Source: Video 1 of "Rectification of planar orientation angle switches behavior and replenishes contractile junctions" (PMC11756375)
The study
The authors film the epithelium of living Drosophila embryos during germband extension, when the tissue lengthens along the head-to-tail (AP) axis, and track by computer the length and orientation of the interfaces (cell-cell contacts) between neighbouring cells.

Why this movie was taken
It follows all the interfaces of one sample cell. Left: spinning-disk confocal image with cell outlines in grey-white; the outline marker and genotype are not stated for this movie (the paper's outline markers are Resille:GFP with Spider:GFP, Gap43:mCherry and E-cadherin:GFP), and no drug treatment is mentioned. The tracked cell is shaded blue and its interfaces are overlaid as straight coloured lines; colours only identify interfaces. Right: angle of each interface (degrees) against time, in matching colours, drawn as the movie runs. 0° is vertical (dorsal-ventral); ±90° is horizontal (AP). The time axis runs 0 to 25 min; 301 frames, so about 5 s per frame if evenly spaced. Playback 10 frames per second. No scale bar.

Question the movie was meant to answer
How, if at all, do the orientations of a single cell's interfaces change over time?

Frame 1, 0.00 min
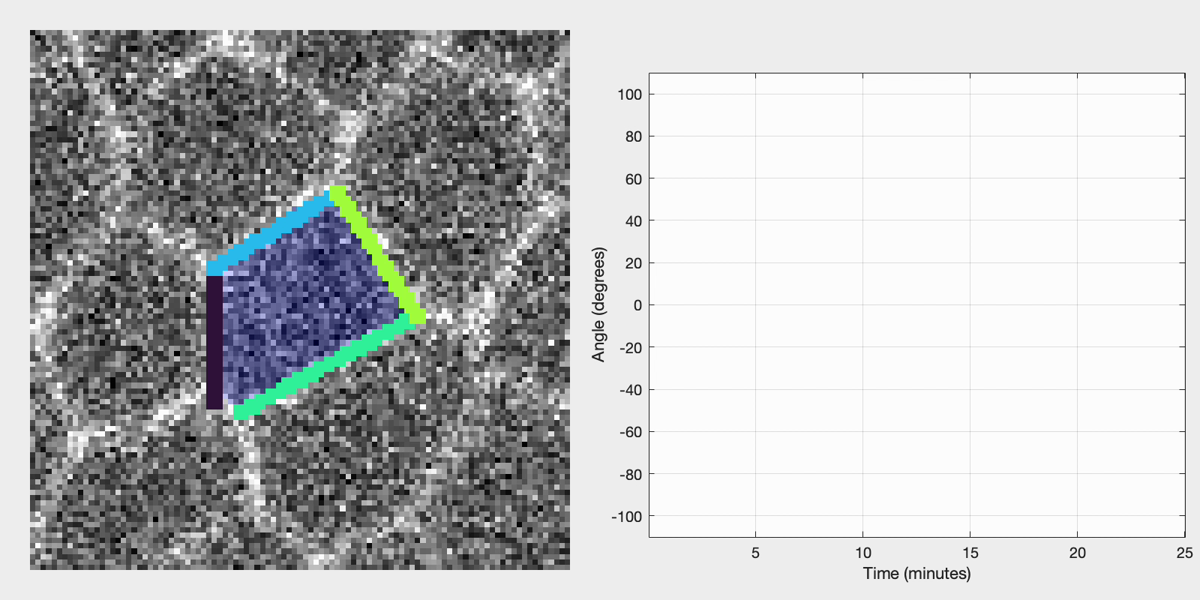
The tracked cell belongs to the germband epithelium, a single sheet of cells joined at their apical sides by E-cadherin junctions, with actomyosin pulling along and across those junctions. Work in this tissue has shown that patterning along the head-to-tail axis, through pair-rule genes and Toll-family receptors, enriches myosin II at vertical (dorsal-ventral) contacts. These shorten, neighbours meet, and new contacts grow out closer to the AP axis, so cells intercalate and the germband lengthens. The movie asks whether contacts keep their orientation or turn as well. Similar turning of all the contacts would suggest rotation of the whole cell, whereas unequal turning would mean the cell is deforming or exchanging neighbours.

At the start, the cell is a compact, skewed four-sided polygon packed among larger-looking neighbours, whose junctions meet it at its corners. One contact lies almost exactly vertical, the orientation expected to be rich in myosin, though myosin is not shown here. The opposite contact tilts roughly 30° from vertical, and the remaining two run nearly parallel, about 60° from vertical and so nearer the AP axis. A small gap at the ventral or dorsal corner between two tracked contacts may hide a very short contact. No angles are plotted yet, so rotation cannot be judged.

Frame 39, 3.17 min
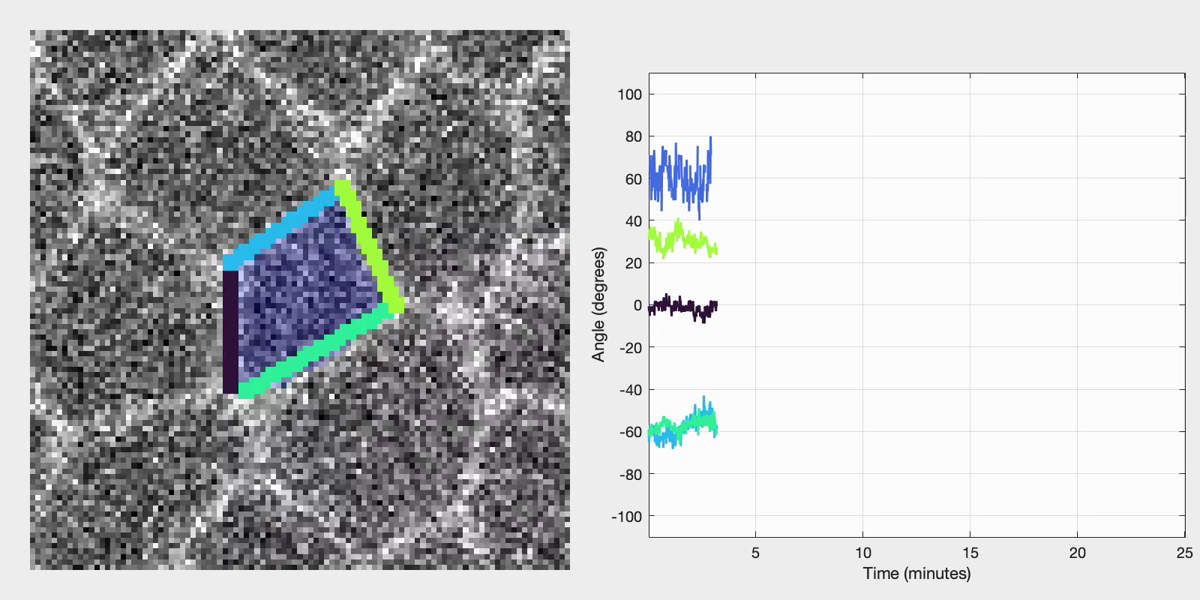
The cell holds its orientation over these three minutes while its apical face becomes smaller. The vertical contact stays within a few degrees of 0° and the opposite one near 30°. The two long contacts drift together from about -62° to the low -50s, then slip partly back. Because the other contacts do not make the same turn, this looks like mild deformation rather than rotation of the whole cell.

The cell's apical area falls by roughly a quarter, mostly after 2 min. Pulses of medial actomyosin are known to tug germband cells in and out on this timescale, and one is a plausible cause, though myosin is unseen and a slight focus shift could contribute.

The gap noted earlier does hold a fifth, very short contact, about 60° from vertical. Its angle jitters because it spans few pixels. It drops out near 3 min, so its two junctions may have merged, but it was also undrawn at the start, so a neighbour exchange cannot be claimed.

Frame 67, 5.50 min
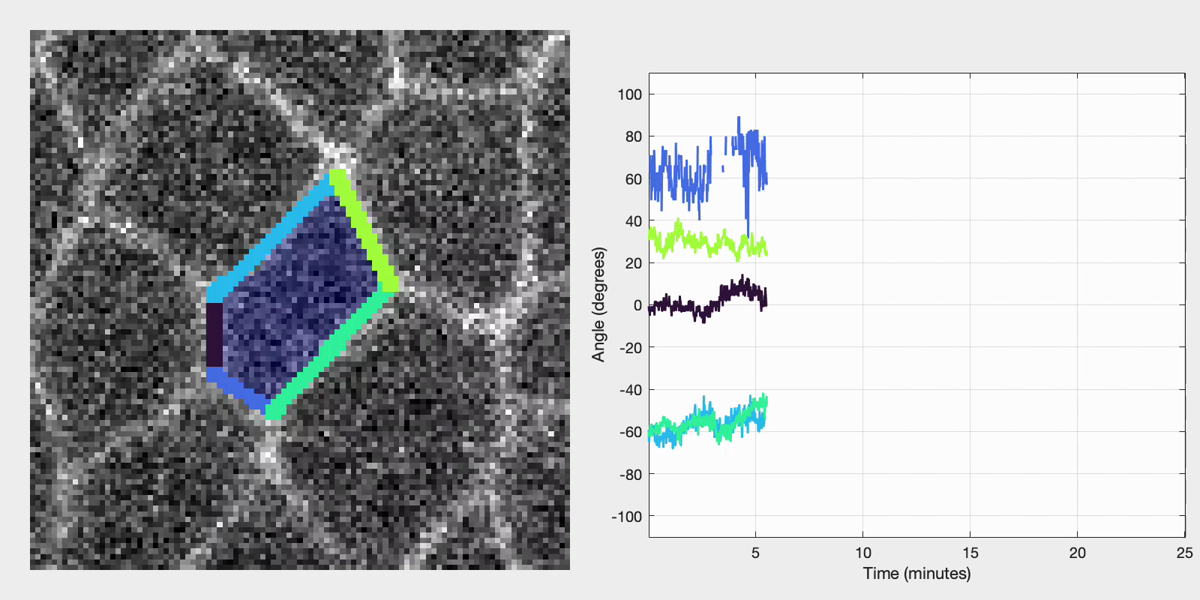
The cell is redistributing its contacts while its long axis tips toward vertical. The fifth contact is real and persists: tracking catches it again from about 3.5 min and it lengthens steadily, correcting the suggestion that its junctions may have merged. The neighbour below now shares a clear border with the cell. The vertical contact then loses nearly half its length, mostly after 5.1 min, as both ends converge. Myosin-driven shortening and vertex sliding, both known in this tissue, could explain this, but the image sharpens over the same seconds, so a focus change may exaggerate the jump.

The two long contacts turn from about -60° toward -45° to -50°. The vertical contact briefly turns the same way, reaching roughly 10°, then returns to near 0°, while the opposite contact stays between about 20° and 35°. These unequal turns still point to shear-like deformation rather than rigid rotation. No neighbour exchange is seen, and apical area has recovered slightly.

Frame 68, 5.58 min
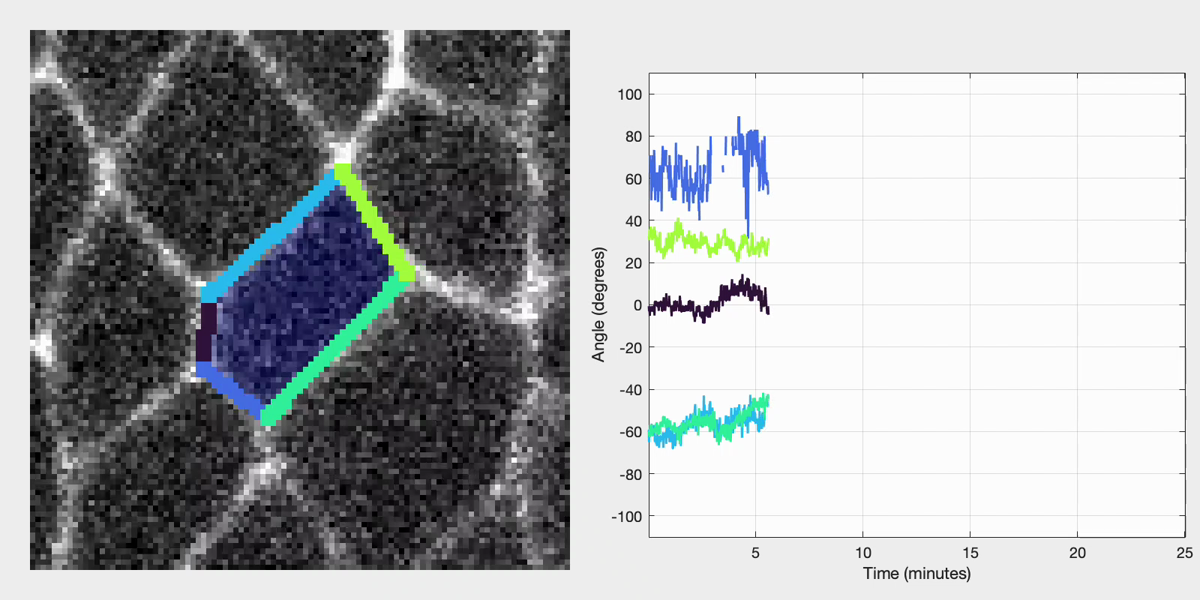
The cell keeps the same five contacts and neighbours across this one step of about 5 s, so there is no exchange and no new turn to report. Its outline grows by roughly 15% and its corners shift outward, but outlines all over the field brighten and sharpen at the same instant. Germband cells rarely change apical area that fast, and a wider view of the same embryo shows the whole field sharpening together while the surrounding tissue spreads by only a few percent. The imaging plane probably moved to a level where membranes are crisper, so most of the jump is likely the outline being placed differently rather than the cell expanding.

The angles largely survive the change: the long contacts stay near -45°, the opposite contact reads about 30°, and the vertical one sits a few degrees below 0°, all within recent scatter. The steeper long contacts are therefore probably a real deformation.

The vertical contact's loss of length is less secure. It had shortened only moderately while the image was still dim, and its abrupt drop came as the sharpening began, so part of that drop probably belongs to the imaging change.

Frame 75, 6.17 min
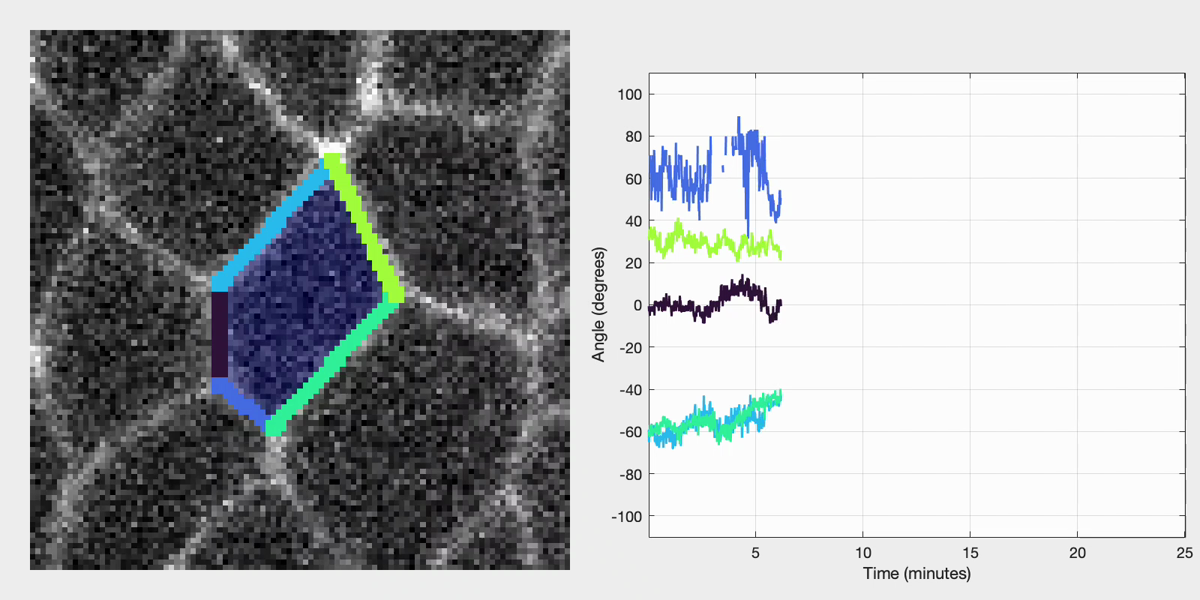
The cell stretches along the dorsal-ventral axis and narrows along the AP axis over these 35 s, with little net change in apical area. The vertical contact lengthens by about a third and its opposite by about a fifth, while the two long contacts shorten slightly. The opposite contact turns from about 30° toward 25°, and the long contacts settle near -42° to -45°. Contacts tilted either way thus turn toward vertical, in opposite senses, as expected for stretching rather than whole-cell rotation. The stretch runs across the direction of tissue extension, so local pulling by neighbours is plausible, although outlines also dim and a focus change may contribute.

The vertical contact's earlier loss of length was therefore not a committed collapse, if it was real.

Just beyond the cell's upper corner, a bright contact between two neighbours shortens by roughly a third. Continued shrinkage could bring the cell against a new neighbour, but no exchange has happened, and myosin is unseen.

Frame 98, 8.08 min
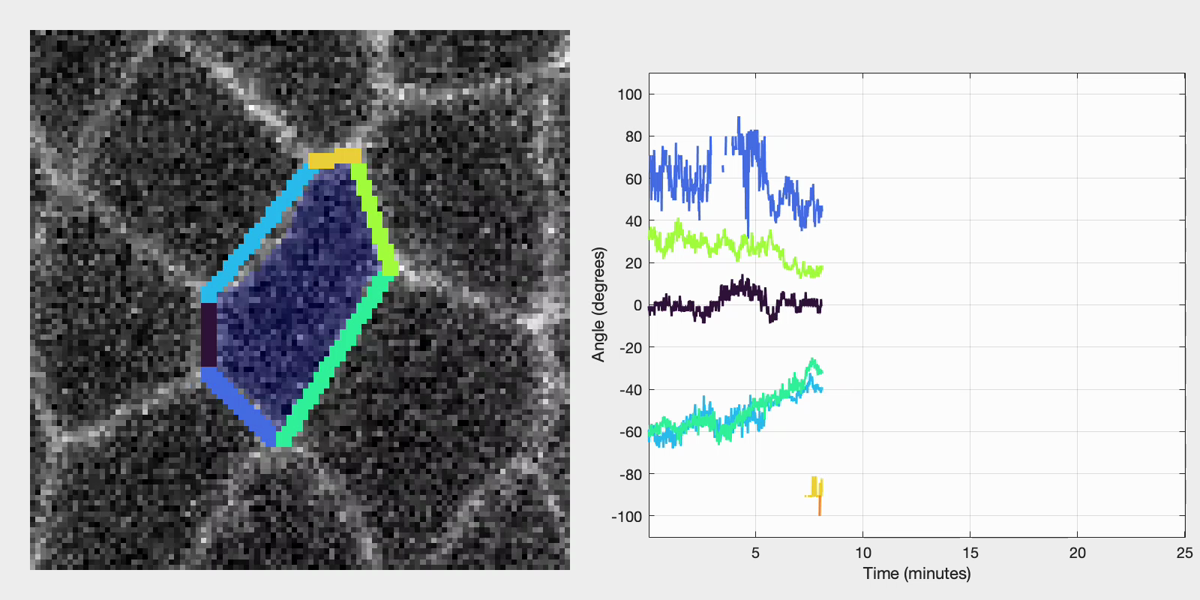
The cell gains a neighbour. The contact beyond its upper corner, already shortening, finishes collapsing into a bright junction point by about 6.8 min. From about 7.2 min this point splits, and the tracked cell meets the cell above along a new short contact, drawn by 7.4 min and still present. This new contact lies almost exactly along the AP axis, as expected when a neighbour exchange resolves in this tissue, though it remains only a few pixels long.

The opposite end may be following: the contact below the cell has nearly vanished, and a similar AP-aligned contact appears briefly near 7.75 min, then drops out, so that exchange is unconfirmed.

The sloping contacts keep turning toward vertical, the upper right one from about 25° to 16° and the lower long one from -43° to -30°, while the vertical contact stays at 0° and shortens modestly. These opposite turns again argue for deformation, now coupled to rearrangement, over whole-cell rotation. The lower long contact also bows inward temporarily, perhaps because tension or pressure is uneven.

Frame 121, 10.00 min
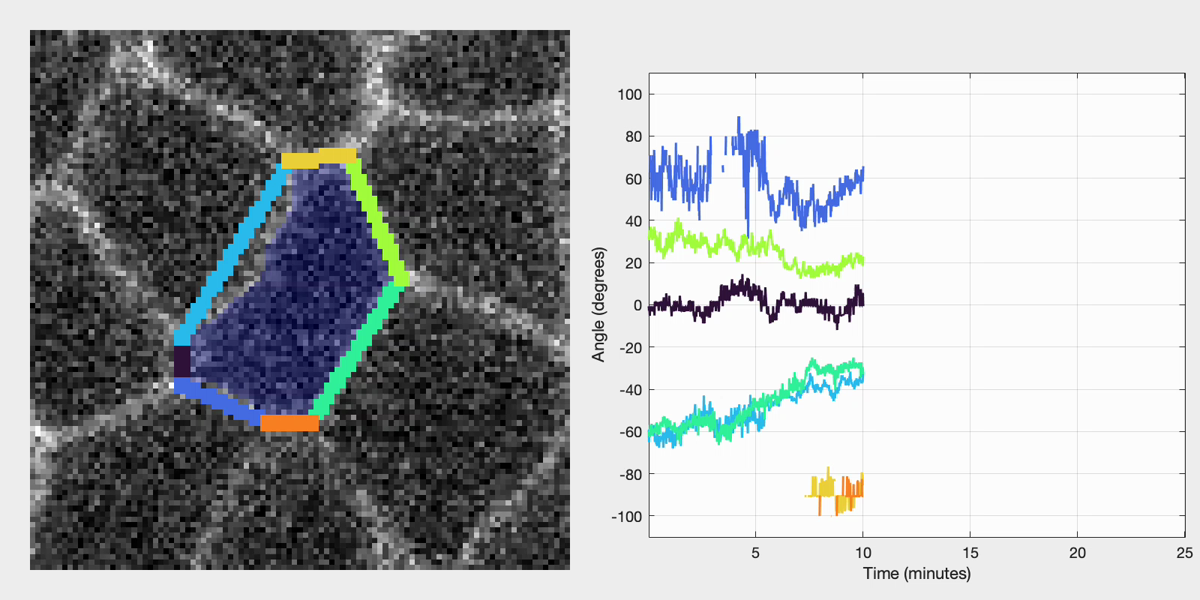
The cell completes a second neighbour exchange and begins to lose contact with another neighbour. The short AP-aligned contact with the cell below returns just before 9.0 min and then stays near ±90°, still only a few pixels long, so the event left unconfirmed earlier is now established. The first new contact, with the cell above, lengthens by about a fifth. With a new AP-aligned contact at each end, the cell widens along AP by about a fifth while its DV height hardly changes, so its apical area increases by a similar amount.

The vertical contact halves in length, mostly after 9.3 min, while remaining within about 10° of vertical. Its upper vertex moves toward a nearly stationary lower one as the upper long contact lengthens. This looks like one-sided vertex sliding, known in this tissue (PMC6037471), and is probably myosin-driven. The upper neighbour bulges inward along that long contact, so local tension or pressure is probably uneven.

The lower left contact turns from about 45° to 60°, toward AP, while the upper long contact turns from about -40° to -34°, toward vertical. Contact turning therefore continues to depend on which vertices move.

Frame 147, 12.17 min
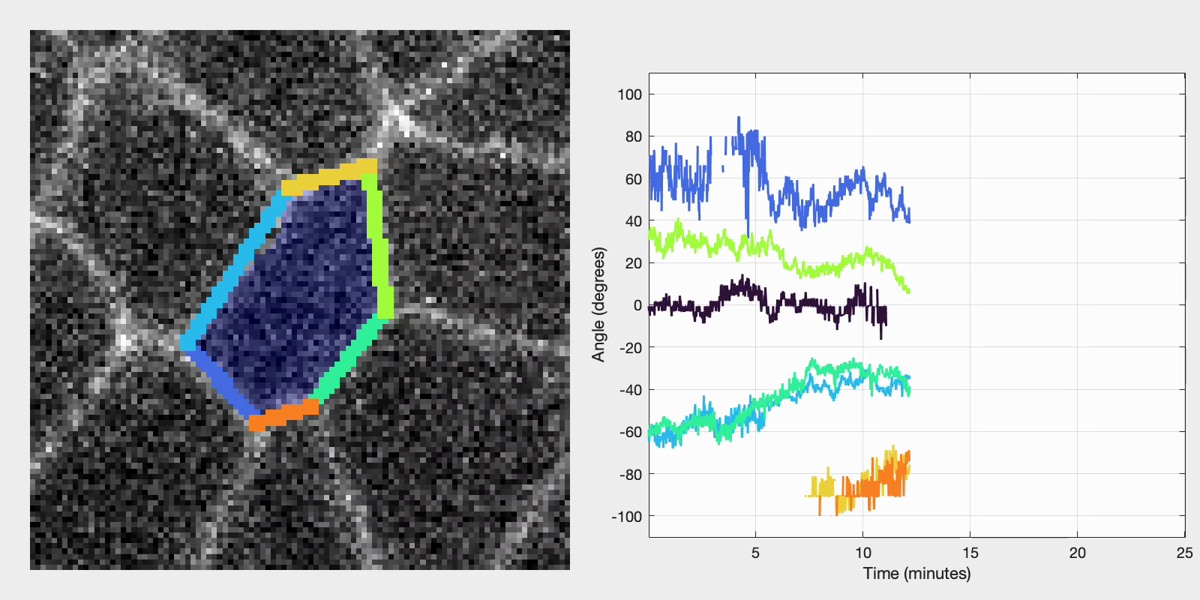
The cell loses a neighbour, completing a third exchange. Its vertical contact, still within about 15° of vertical, flickers and collapses to a point by about 11.1 min. The upper and lower neighbours then meet beside this corner, and by 11.8–12.2 min a short contact between them, aligned roughly along AP, separates the tracked cell from its former neighbour. This is the shrink-then-resolve sequence known in this tissue; a bright vertex marks the far end of the new contact, but myosin is unseen.

The lower right long contact loses about a third of its length and slips from -30° back to -40°, toward AP, so shortening here does not go with turning toward vertical. Over the same period the contact with the cell above lengthens by about half.

The contacts from the earlier exchanges persist, although the lower one briefly goes undrawn near 10.3 min. Both tilt away from AP, from near -90° to about -75°. The lower left contact steepens from about 60° to 45° and the right one from about 24° to 9°, so these pairs turn toward vertical in opposite senses. The cell's apical area falls by more than a tenth, consistent with deformation rather than rotation. The neighbour's inward bulge largely flattens, suggesting that the local imbalance eased.

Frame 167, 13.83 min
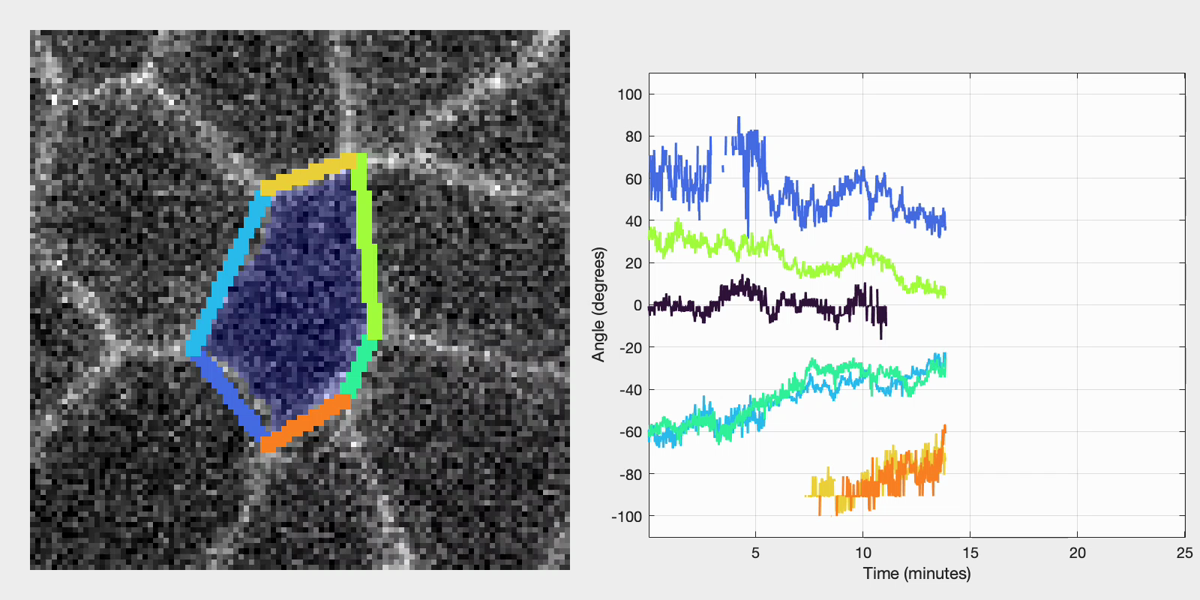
The cell narrows along AP by about an eighth while the corners at its lower end rearrange. Its apical area dips by nearly a tenth and recovers. Its height stays nearly constant apart from a brief rise of about a twentieth near the end, so there is little lasting DV stretch. The left long contact turns from about -33° to -26° and the lower end contact from about -74° to -66°, while the lower left contact turns slightly in the opposite sense, from about 45° to 40°. All three move toward vertical, which again suggests deformation rather than rotation.

After about 13.25 min the lower right contact loses a further third of its length as its two vertices converge, and it turns back toward vertical, to nearly -28°. The adjoining contacts lengthen. Vertices are thus sliding along the outline, so length moves between contacts, perhaps under junctional tension. No neighbour is lost there.

The third exchange consolidates as the new AP-aligned contact beside the left corner lengthens. At the upper right corner, a short, bright, steep contact between two neighbours shrinks until another cell reaches the corner by about 13.6 min. This four-cell meeting could yield another exchange, but no new contact is tracked yet.

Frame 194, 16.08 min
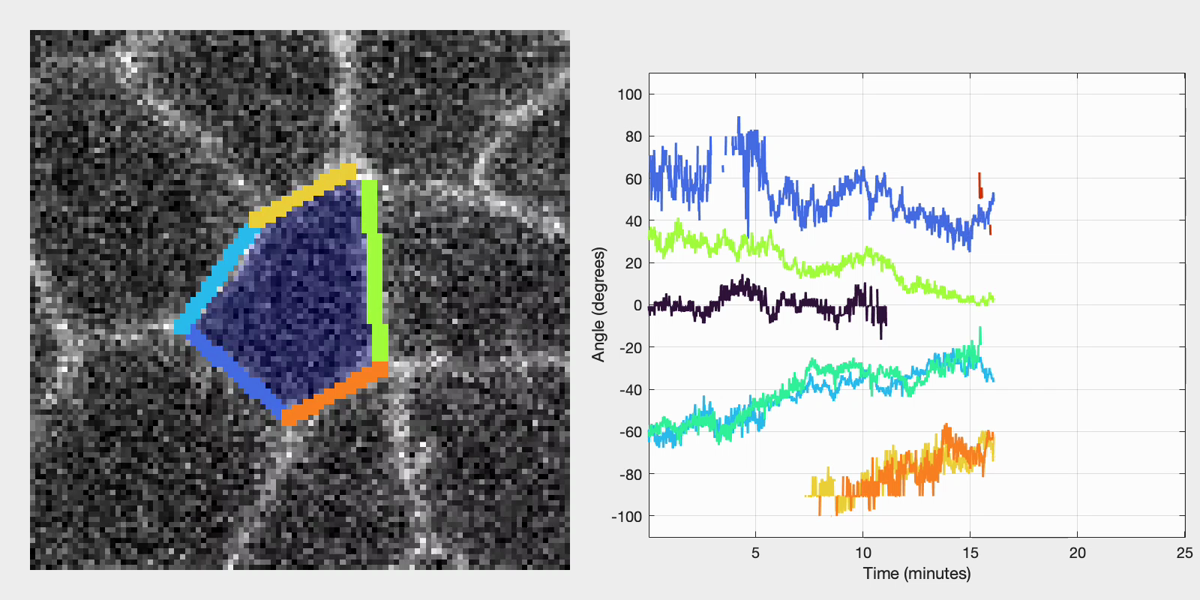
The cell loses a second neighbour as its lower right contact finishes collapsing by about 15.5 min and stays gone. This contact began near -60°, closer to AP, and had turned to about -30° by 8 min before losing any length. It slipped back toward -40° while it first shortened, then turned steeper again and vanished at roughly -20°. Most of its turning thus preceded its shrinkage, perhaps carrying the contact into the myosin-rich orientation, though myosin is unseen and the link is not a simple one. At that corner, the right and lower neighbours now appear to meet across a very short gap, not yet a clear new contact.

After about 15 min the cell widens along AP by about a tenth, with only slightly less DV height. The two left contacts turn toward AP in opposite senses, from the mid-30s to nearly 50° and from about -28° to -33°, while the right contact settles near 2°. The lower end contact lengthens by about a quarter and the upper one by less. This again fits deformation plus rearrangement, not rotation.

At the upper right corner, a tiny contact is tracked only fleetingly, so a gained neighbour there remains unconfirmed. Beyond it, an AP-aligned contact between neighbours roughly doubles in length.

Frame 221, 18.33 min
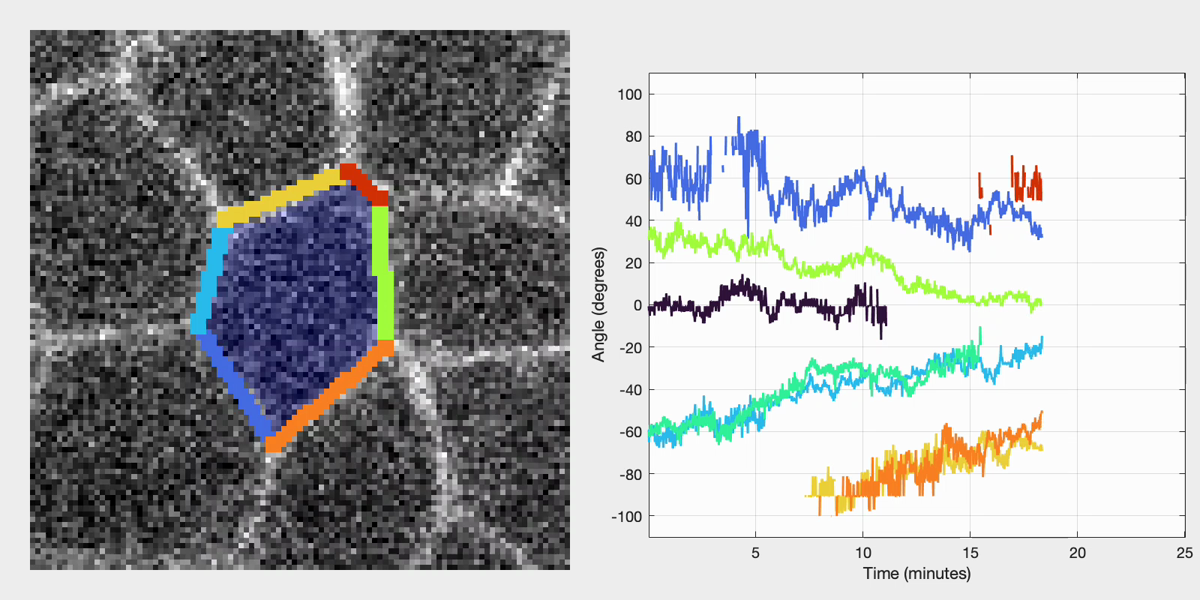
The cell gains a neighbour at its upper right corner. The contact seen only fleetingly earlier is tracked repeatedly from about 17.0 min and persists, although it is only a few pixels long, so its 50–65° angle is approximate. That orientation nearer AP fits resolution of the four-cell meeting noted earlier. The right contact loses about a fifth of its length as the corner splits, while staying near vertical.

The cell also stretches a little under a tenth along DV, with no change in AP width, and its apical area rises by roughly 15%. The two left contacts turn toward vertical in opposite senses, from about -33° to -19° and from about 47° to 34°, reversing the previous widening. The lower contact turns from about -63° to -54° and lengthens by over a third, whereas the upper one changes little in angle. This again argues for deformation over rotation.

The upper left contact loses about a quarter of its length, most of it by about 17 min, and then fluctuates without a clear recovery, so length is passing from this contact to others around the outline.

